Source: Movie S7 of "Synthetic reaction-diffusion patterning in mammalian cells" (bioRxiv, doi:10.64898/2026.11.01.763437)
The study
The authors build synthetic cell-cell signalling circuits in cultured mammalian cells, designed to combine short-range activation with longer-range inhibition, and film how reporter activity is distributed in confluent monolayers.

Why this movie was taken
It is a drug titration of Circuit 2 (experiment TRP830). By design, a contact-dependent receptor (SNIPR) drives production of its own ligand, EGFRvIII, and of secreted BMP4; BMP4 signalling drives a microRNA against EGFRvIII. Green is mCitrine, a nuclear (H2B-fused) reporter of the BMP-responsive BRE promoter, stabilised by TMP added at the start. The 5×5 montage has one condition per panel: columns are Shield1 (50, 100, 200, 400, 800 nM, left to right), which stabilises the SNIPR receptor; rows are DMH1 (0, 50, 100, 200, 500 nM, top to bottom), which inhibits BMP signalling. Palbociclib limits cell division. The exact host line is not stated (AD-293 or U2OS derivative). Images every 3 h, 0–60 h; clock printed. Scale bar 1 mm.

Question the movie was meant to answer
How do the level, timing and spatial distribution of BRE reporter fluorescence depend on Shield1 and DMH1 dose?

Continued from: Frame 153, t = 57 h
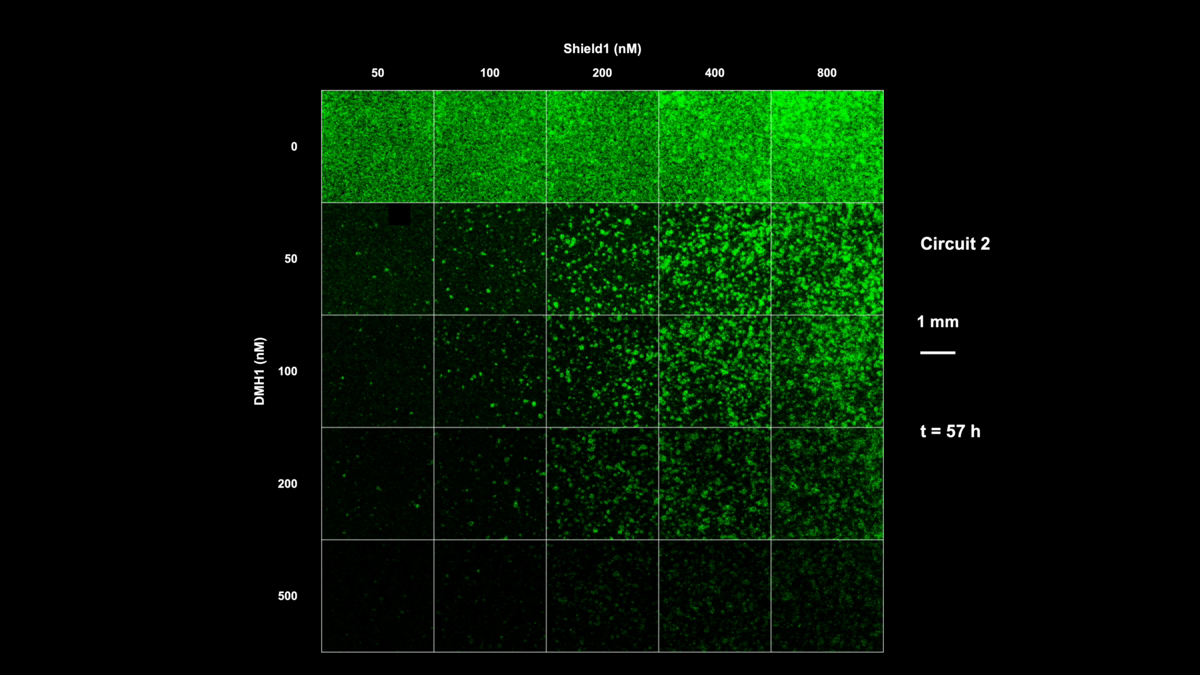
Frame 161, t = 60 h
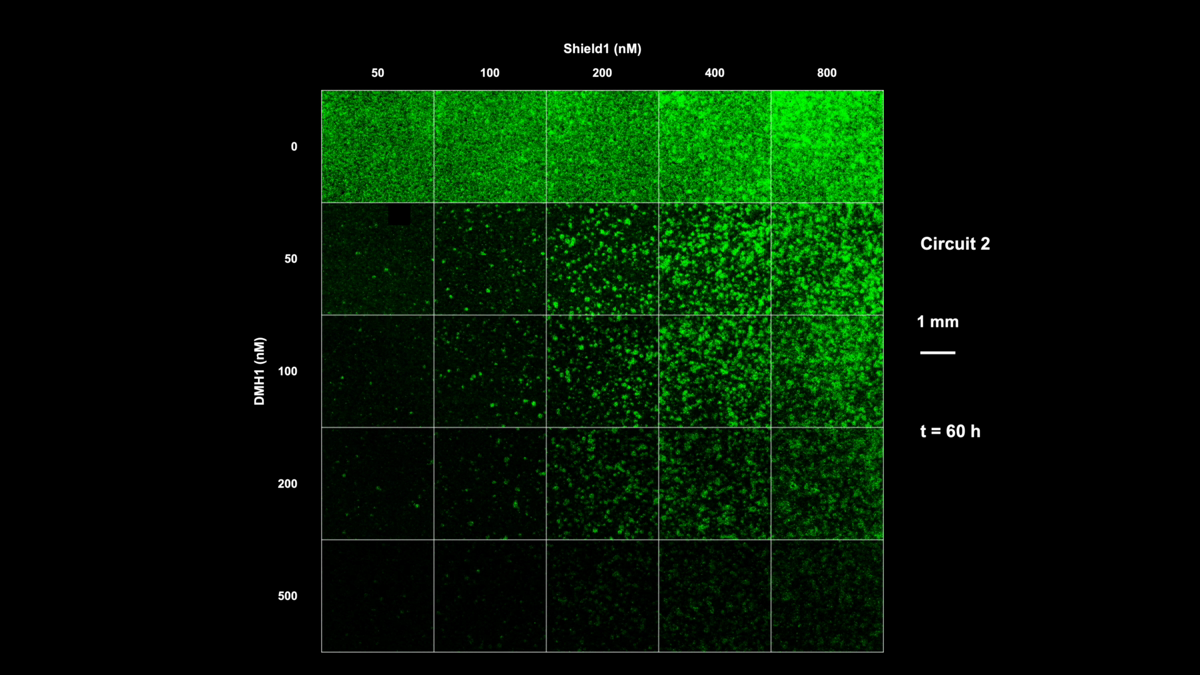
The activated territory is still growing as the movie ends: from 57 to 60 h, wells at 800 nM Shield1 gain about 8-13% under 50-500 nM DMH1, one of their fastest late steps, and those at 400 nM about 5-7%. Undrugged cells at 50 nM Shield1 lose another 5%, so the fading seen at 57 h continues.

The final dose map shows that the cells' BMP response is most patchy at partial block. Without DMH1 the whole monolayer responds, evenly at low Shield1 and in brighter clumps at 400-800 nM. At 50-200 nM DMH1 the response is focal: sparse at 50-100 nM Shield1, discrete and stationary at 200 nM, crowded and partly merged at 400 nM, and nearly continuous over large areas at 800 nM, where about two-thirds of the well is bright at 50 nM DMH1. At 500 nM DMH1 foci are numerous at high Shield1 but faint. Confinement is thus weak where activation gain is high. Whether DMH1 truly releases EGFRvIII from repression, or mainly removes the background that hides active groups, needs a direct EGFRvIII readout.

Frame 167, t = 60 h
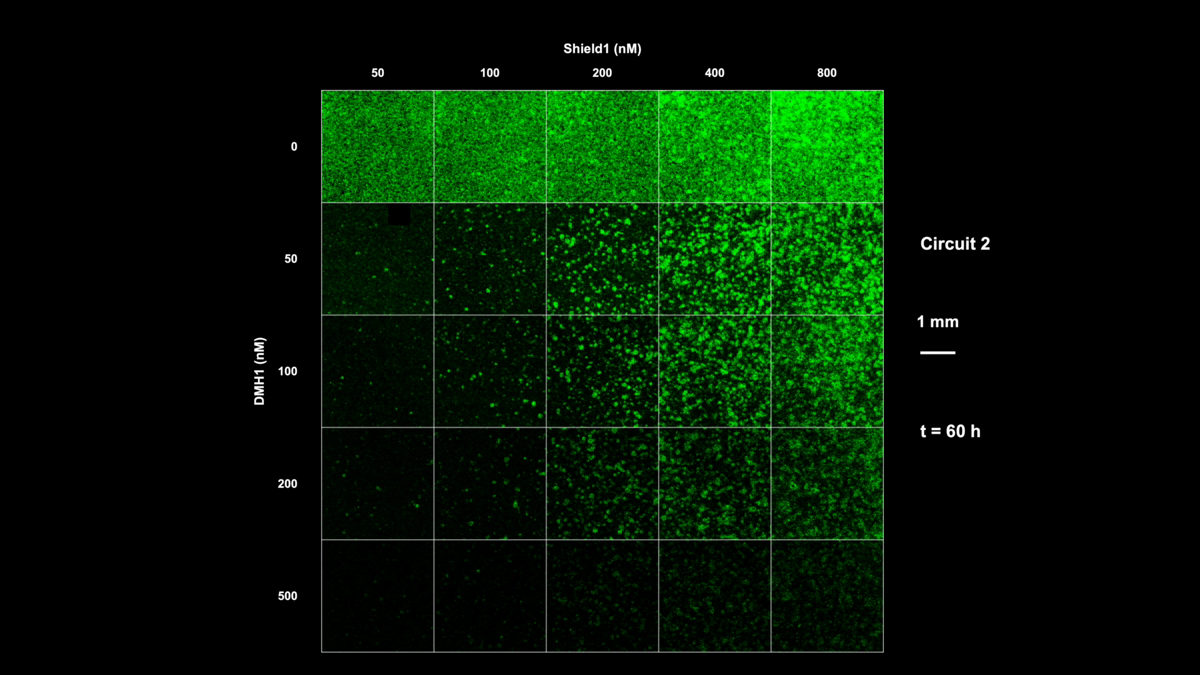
The cells are shown again at 60 h, so no biological time has passed and the unchanged H2B-mCitrine pattern says nothing about whether BMP or SNIPR signalling is still active. Foci under DMH1 and the bright undrugged monolayers match one for one, and any brightness difference is display flicker.

The split between Shield1 setting how many groups ignite and DMH1 setting how brightly they report holds only among drugged wells with countable foci. At 800 nM Shield1 the responding groups have merged over large areas and cannot be counted, and at 50 nM Shield1 the undrugged cells respond everywhere while drugged cells form few foci. DMH1 therefore also affects how widely cells respond, probably by blocking both basal and circuit-made BMP. Because it acts on the reporter's own pathway, separating weaker readout from true release of EGFRvIII would need EGFRvIII measured directly, or a control without the microRNA.

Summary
Engineered cells activate touching neighbours through SNIPR and EGFRvIII and secrete BMP4. By design, BMP signalling induces the microRNA that restrains EGFRvIII and also drives H2B-mCitrine. From near-dark at 0 h, undrugged monolayers brightened everywhere by 3 h and peaked at about 33-36 h at 50-400 nM Shield1. Shield1 made only about a 1.2-fold difference through 30 h, so basal or serum BMP, with TMP rescuing existing reporter, probably supplied most of this rise. DMH1 suppressed it in a dose-dependent way. Under DMH1, foci about 60 µm across appeared at about 15 h, ignited fastest at 18-24 h and tapered by about 39 h.

The pattern never froze. At 400-800 nM Shield1, responding groups kept brightening and widening to about 85-105 µm, and bright territory at 50 nM DMH1 with 800 nM Shield1 grew from 20% of the well at 30 h to 66% at 60 h. Gains were focus-centred until 36 h, but after 45 h gap cells gained as much as the flanks of foci. This fits shared BMP4 build-up or scattered late activation better than a relay front alone. At 200 nM Shield1 foci stayed put, and at 50 nM cells dimmed.

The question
The movie answers this clearly for the reporter and only partly for the circuit. Raising DMH1 lowers BRE signal at all times. Without DMH1, the response is early and monolayer-wide; from 33 to 60 h it falls by about 15-25% at 50-200 nM Shield1 and by less at 400 nM, and holds or rises slightly at 800 nM. Under 50-200 nM DMH1 it is focal: sparse at 50-100 nM Shield1, discrete at 200 nM, crowded at 400 nM and merging at 800 nM. At 36 h, focus number depends on Shield1 and hardly on DMH1 from 50 to 500 nM, whereas focus brightness falls with DMH1. Focus spacing at 21-30 h is no more even than chance. Reporter stability and DMH1's action on the reporter pathway prevent reading EGFRvIII or proving long-range inhibition.

In another Circuit 2 recording of the study (Movie S6), BRE lit the monolayer while UAS, presumably the SNIPR output, was still confined to scattered cells, and the two became strongly co-localised later. That supports an early basal response and later circuit-driven foci.

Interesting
1. Undrugged cells at low Shield1, and the cells between foci at 50-100 nM Shield1 with 50 nM DMH1, dim after about 33 h, while gaps at 800 nM Shield1 brighten. Basal BMP may run down while circuit-made BMP4 accumulates. Confidence is high for the changes and low to moderate for the cause. Replenish medium or add Noggin, with a constitutive TMP-stabilised reporter as control.

2. At 50-200 nM DMH1, wells at 800 nM Shield1 start with fewer foci than those at 400 nM at 15-18 h, but cover more area by 60 h. High receptor levels might delay ignition by binding EGFRvIII in the same cell, as Delta inactivates Notch in cis (PMC8027629), yet favour later spread. Confidence is moderate for the delay, which recurs in three rows, and low for the mechanism. Image EGFRvIII in replicate wells at matched density.

3. Undrugged cells at 400 nM Shield1 become clumped after about 45 h, with groups of brighter cells in a monolayer that was even before. Circuit activity may emerge there without DMH1 as basal drive falls. Confidence is moderate for the clumping and low for the cause. Image UAS or EGFRvIII alongside BRE in undrugged wells.

